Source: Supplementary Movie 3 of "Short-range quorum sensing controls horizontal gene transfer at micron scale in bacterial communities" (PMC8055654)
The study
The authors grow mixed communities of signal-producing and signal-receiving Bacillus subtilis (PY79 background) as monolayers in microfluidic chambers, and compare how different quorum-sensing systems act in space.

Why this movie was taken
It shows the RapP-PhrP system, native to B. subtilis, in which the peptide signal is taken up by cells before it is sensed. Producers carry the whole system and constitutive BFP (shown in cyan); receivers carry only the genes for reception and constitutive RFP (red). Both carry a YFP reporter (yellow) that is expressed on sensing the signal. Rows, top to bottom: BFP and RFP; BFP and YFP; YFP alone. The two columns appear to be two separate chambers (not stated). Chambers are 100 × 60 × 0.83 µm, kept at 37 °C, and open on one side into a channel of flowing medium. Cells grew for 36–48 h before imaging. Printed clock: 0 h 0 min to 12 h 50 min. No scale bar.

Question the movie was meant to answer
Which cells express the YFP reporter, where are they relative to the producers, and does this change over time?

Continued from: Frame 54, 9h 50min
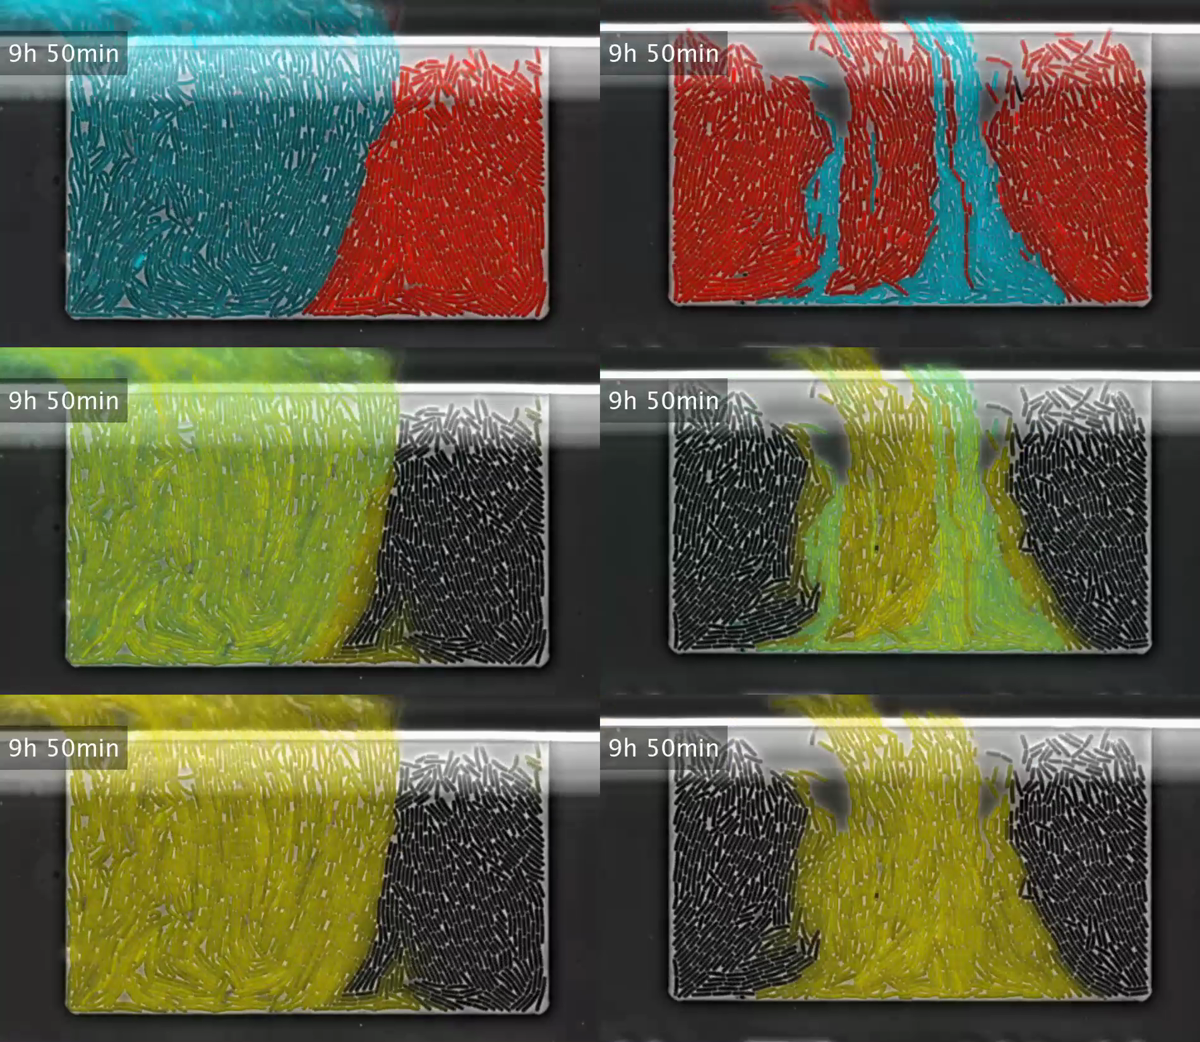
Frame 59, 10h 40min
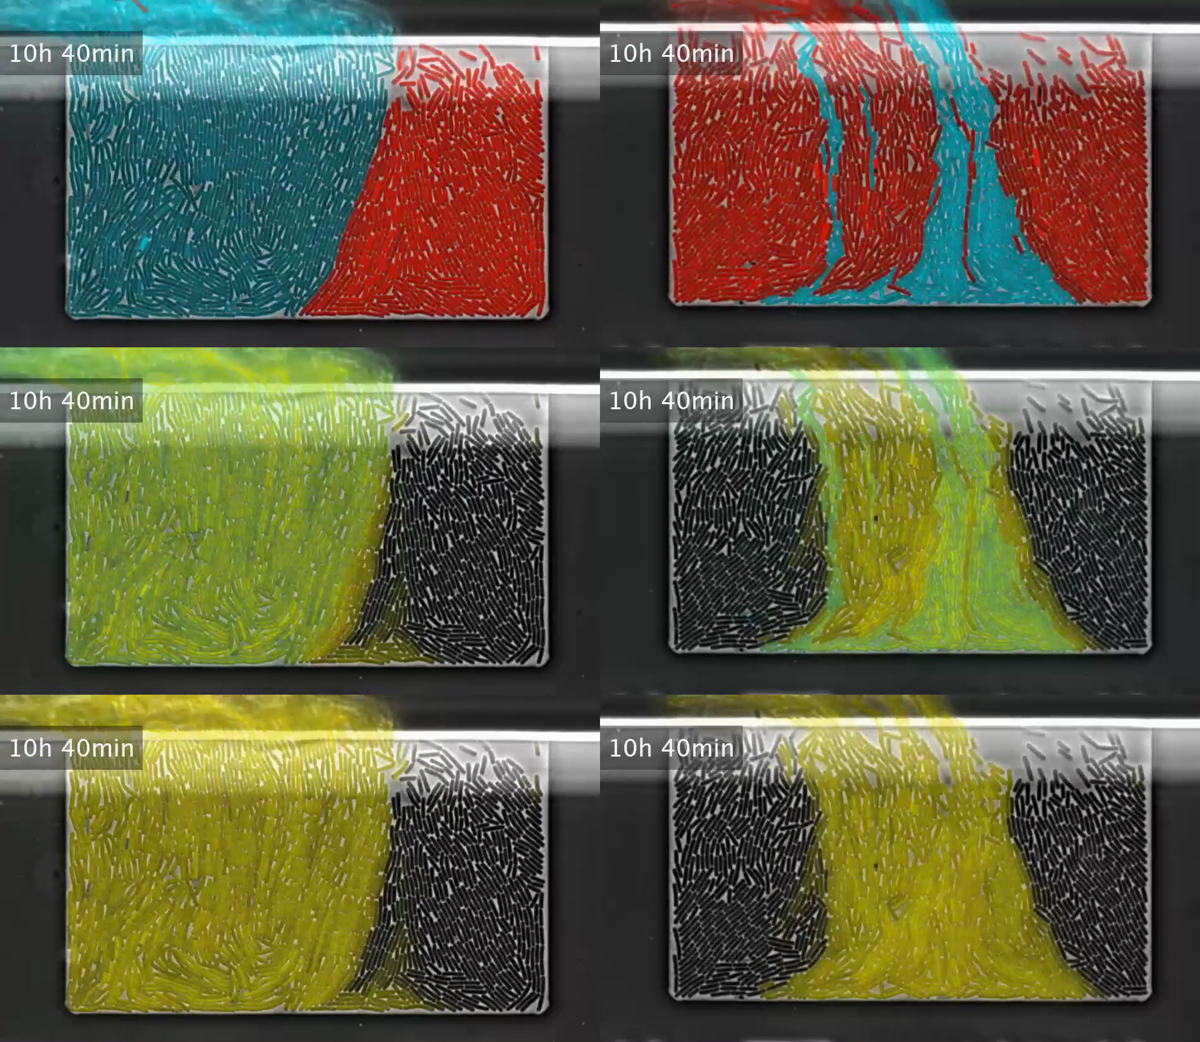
Growth strips away the responding receivers outside the broken producer lane of the mixed chamber, while those enclosed by producers keep sensing. Over 50 minutes, allowing for clock rounding, the gaps near the exit close in about 20 minutes, and the lane stretches into a thin strand reaching the mouth again. Its outer YFP-positive rim, roughly 5 µm wide, is mostly gone within 30 minutes, leaving dark receivers almost against the strand and a few dim ones deeper in. Export and displacement probably removed these cells faster than dilution alone could; a thin lane may also supply too little PhrP to induce the newcomers. The opposite flank, backed by many producers, keeps a rim of a few micrometres.

The main interface moves by no more than about 1–1.5 µm. Near the mouth the responding band thickens to 3–5 µm at about 30 minutes, then thins to about 1 µm again as those cells leave. The dim patch near the back wall grows mouthward by about 4 µm, still beyond dark cells, and does not fade. Growth alone should have cut its stored YFP by about 40%, so these receivers are probably still making YFP, although brighter cells arriving along the wall could also top it up.

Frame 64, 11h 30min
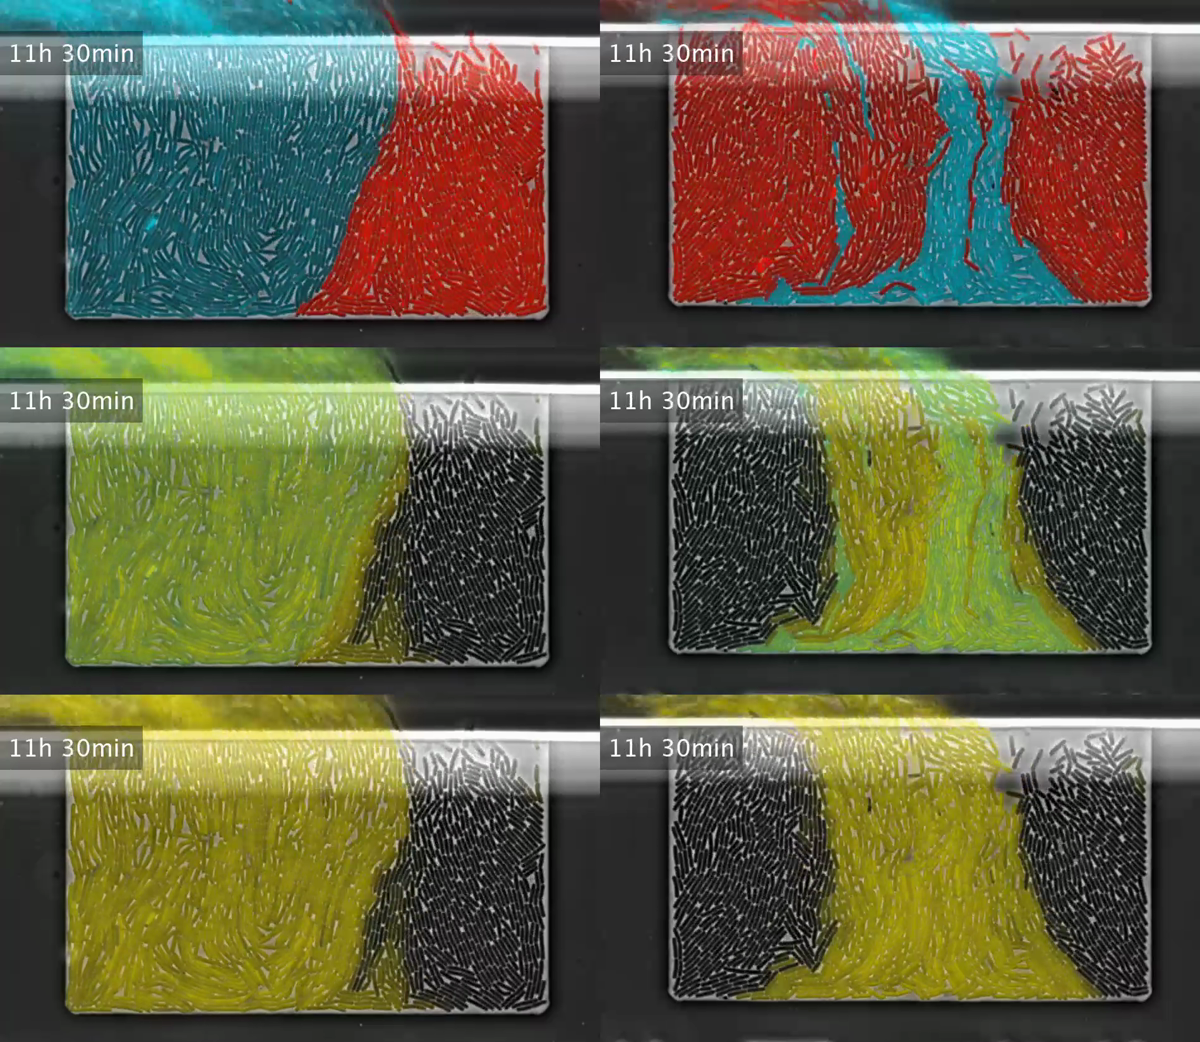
In the mixed chamber, receivers now show that YFP reflects a cell's history as well as its present PhrP supply. The thin outer producer strand breaks within about 20–30 minutes and leaves only remnants. Enclosed receivers stay YFP-positive, while dark receivers now lie almost directly beside them toward the mouth. A diffusing peptide should not differ so sharply between neighbours, so this step probably reflects earlier exposure. Continued PhrP from the central producers and from the remnants may still help keep the inner receivers on, and dilution of their YFP is not yet visible.

On the opposite flank, responding receivers at the exit are displaced or expelled, leaving dark receivers close to the producers; deeper in, the rim remains about 4 µm wide.

At the main interface, producers advance about 1.5 µm near the mouth, and the YFP edge follows, so a thin band still reaches the exit. The dim patch near the back wall draws in by about 4 µm along the wall but lengthens mouthward by a similar distance, and its YFP-positive area grows by about a quarter to a half at unchanged brightness. Transport therefore shapes it, but dilution of old YFP alone cannot account for it: these receivers are probably still producing YFP. Allowing for clock rounding, this interval is 50 minutes.

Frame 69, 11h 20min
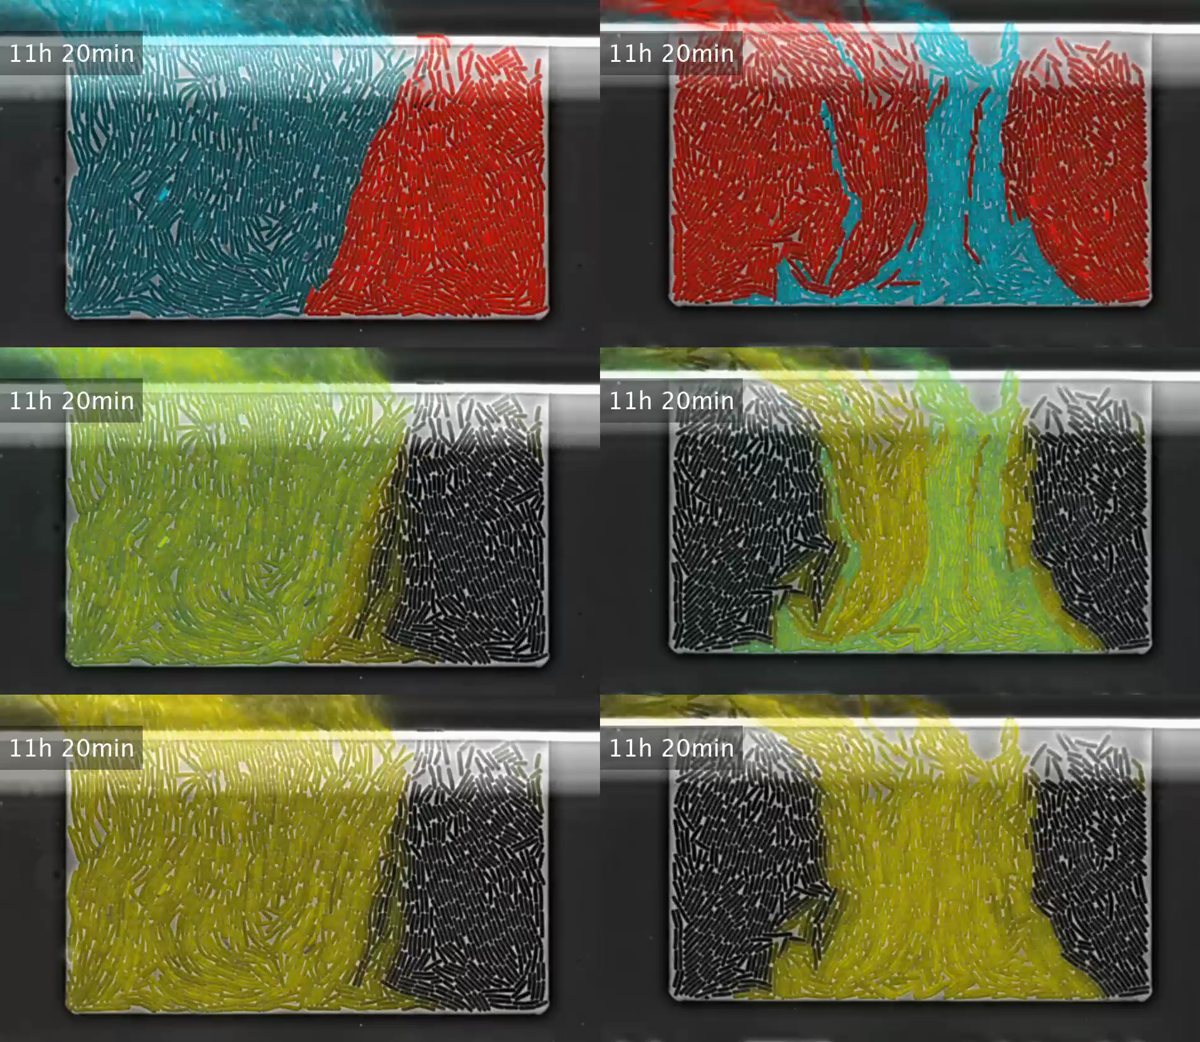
The response still hugs the producers, but receivers' YFP records movement as well as sensing. In the mixed chamber, dark receivers push about 8 µm along the back wall, blunting the producer tip there. In the pocket between this tip and the producer remnant, dim YFP-positive receivers increase nearly threefold in area, mostly over the last 20–30 minutes. The first of them had bordered the tip and were pushed mouthward ahead of it; others may be newly switched on by PhrP from two sides, though dim cells squeezed in from the neighbouring block would look similar.

Cells detach near the exit after about 20–30 minutes. On that flank a responding rim of about 4–6 µm again reaches the mouth, probably carried from deeper in. The central receivers, now bordered on one side only by producer remnants, remain as YFP-bright 7–9 µm from the nearest producer as beside one.

At the main interface, receivers advance 2–3 µm at mid-depth. The outlying dim receivers stretch mouthward to nearly 30 µm from the back wall, separated from the bright rim by a narrowing file of dark cells. Because those dark cells lie nearer the producers, a wider PhrP gradient does not explain the patch; because the patch keeps its brightness while growing, old YFP alone does not either. A lineage that stays responsive once switched on would fit. Allowing for clock rounding, this interval is 50 minutes.

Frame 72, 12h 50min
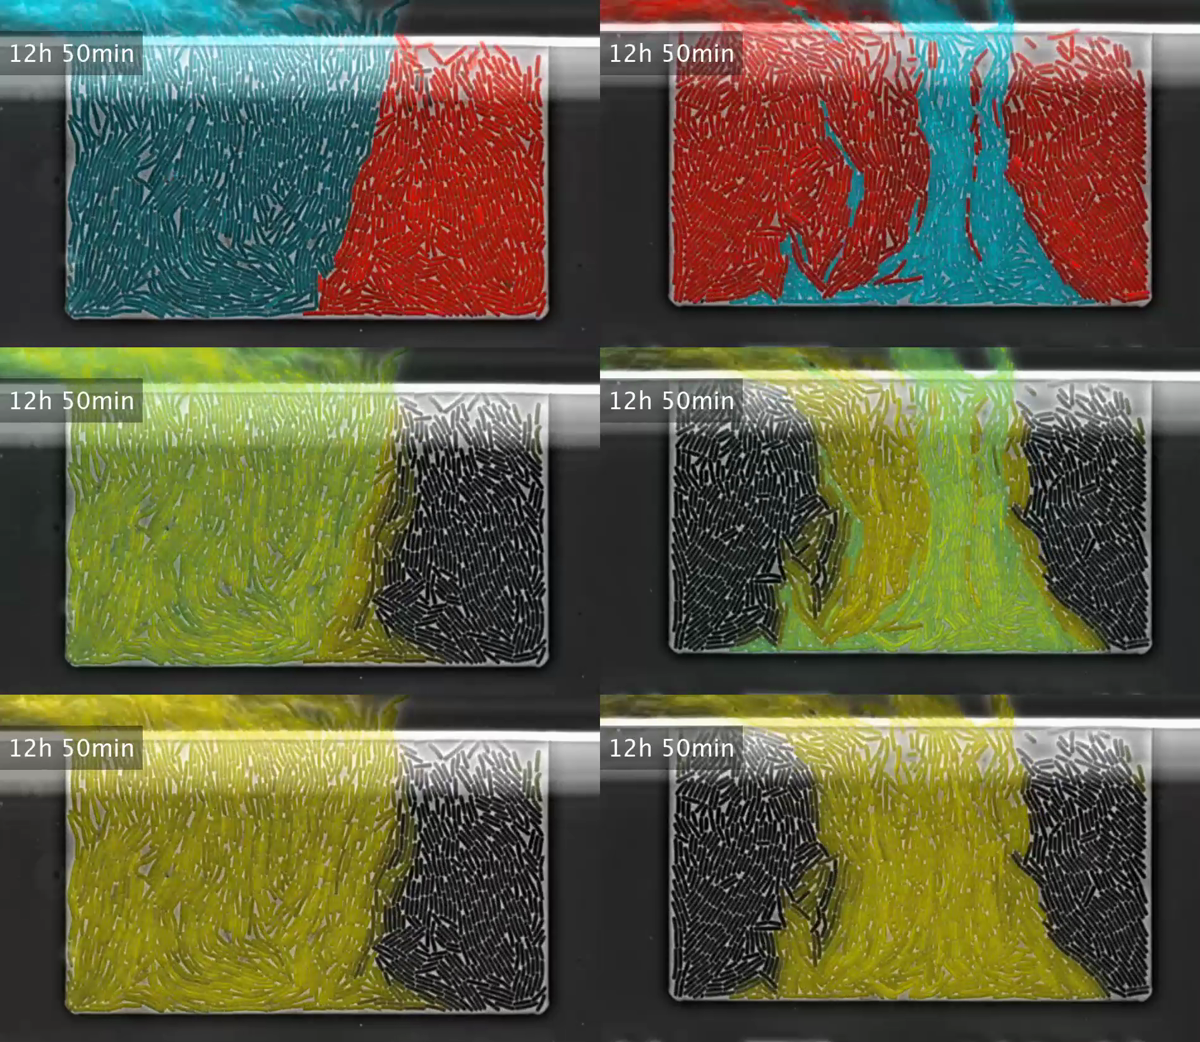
PhrP signalling ends the movie short-range along most borders, and receivers in one corner of the mixed chamber show the best sign of new induction. In the pocket between the back-wall producer tip and the producer remnant, more receivers now carry dim YFP, and the group extends about 5–8 µm mouthward as the tip grows a thin spike beside it. Their summed YFP rises by about half in 30 minutes, whereas growth only spreads existing YFP over more cells, so the increase favours sensing of PhrP from two sides, although bright cells moving in from the block may contribute.

Enclosed receivers stay on. On the opposite flank, a notch of dark receivers almost touching the producers travels about 10 µm mouthward, while a bright rim of about 4 µm persists nearer the exit.

At the main interface, producers advance about 3 µm at the back and receivers a similar distance at the mouth. The outlying dim receivers stretch mouthward toward the bright band, while dark receivers push in behind them, again suggesting transport. YFP-positive receivers still line the back wall to about 20 µm from the producers, the one place where the response has spread and stayed. Allowing for clock rounding, this interval is 30 minutes.

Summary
Producers secrete the PhrP precursor. From other work, mature PhrP is imported by Opp [PMC10569065] and inhibits RapP inside the cell; here YFP reports that response. Signalling was already established at 0h 0min: nearly all producers and only nearby receivers were YFP-positive. Along most borders the response never spread, while growth toward the mouth kept redrawing it. At the main interface, YFP-bearing receivers filled space left by expelled producers (4h 30min), then washed out (4h 0min). From 5h 40min a file of responding receivers grew along the back wall, reaching about 25 µm from the producers by 8h 30min and forming a dim patch by 9h 50min that lasted to the end. In the mixed chamber, responding receivers flared at the mouth (5h 40min) and were swept out by 6h 0min; producers detached on both flanks at 9h 50min, and one outer lane broke by 11h 30min. Enclosed receivers stayed on. At 11h 20min–12h 50min, dim receivers increased in a corner pocket, probably partly by new induction. The printed clock appears to round hours up from the half-hour, so the final 12h 50min is probably about 11h 50min, and 4h 30min precedes 4h 0min.

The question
Almost all producers express YFP, as do receivers beside or enclosed by them. Outside producer groups, the responding band is usually 2–8 µm wide, about 9 µm at most at the start; farther receivers stay dark. The borders move with the cells, and the band shows no lasting expansion except for the lineage along the back wall. The movie answers clearly who responds and where, as 0h 0min, 2h 20min, 5h 40min, 9h 50min and 12h 50min show. It answers only partly how far PhrP itself reaches, because displaced cells carry YFP and new cells lag. In the companion movies, receivers of the non-absorbing ComQXP system respond strongly for about 40–50 µm, and those of the absorbing PlcR-PapR system show a graded tail of about 20 µm. Short reach here fits removal of peptide by uptake, but the systems also differ in sensitivity: in other work a PhrP-responsive RapP needed more than 1 µM peptide for half its response [PMC10569065]. No uptake-deficient strain is shown.

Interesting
1. YFP seems to record cell history. Dark receivers lie almost touching producers (9h 50min, 11h 30min), while a dim patch lies beyond dark cells (9h 50min to 12h 50min). Growth should halve stored YFP about every 65–85 minutes, yet the patch keeps its brightness while growing, so its cells probably still make YFP or are topped up by bright cells along the wall. A lasting on-state, a genetic variant or PhrP trapped in the corner could explain this; confident about the history, not its cause. Lineage tracking with a short-lived reporter, or re-growing patch cells without producers, would test it.

2. Enclosed receivers stay as bright as producers across a block 15–20 µm wide (8h 30min to 12h 50min), although one-sided rims are usually narrower. This outlasts several halvings, so old YFP alone is unlikely; PhrP from both sides may add up, with help from producer remnants, although display scaling may hide small differences. Moderately confident. Bleaching YFP in the block's centre and measuring recovery, with receivers flanked on one or two sides, would test it.

3. Thin producer tips along the back wall look weak in YFP (0h 0min, 3h 0min). Neighbouring receivers may drain their PhrP, so self-sensing would depend on group size; cell-to-cell variation could also explain it. Low confidence. Surrounding tips with Opp-deficient receivers should restore YFP if drainage is responsible.

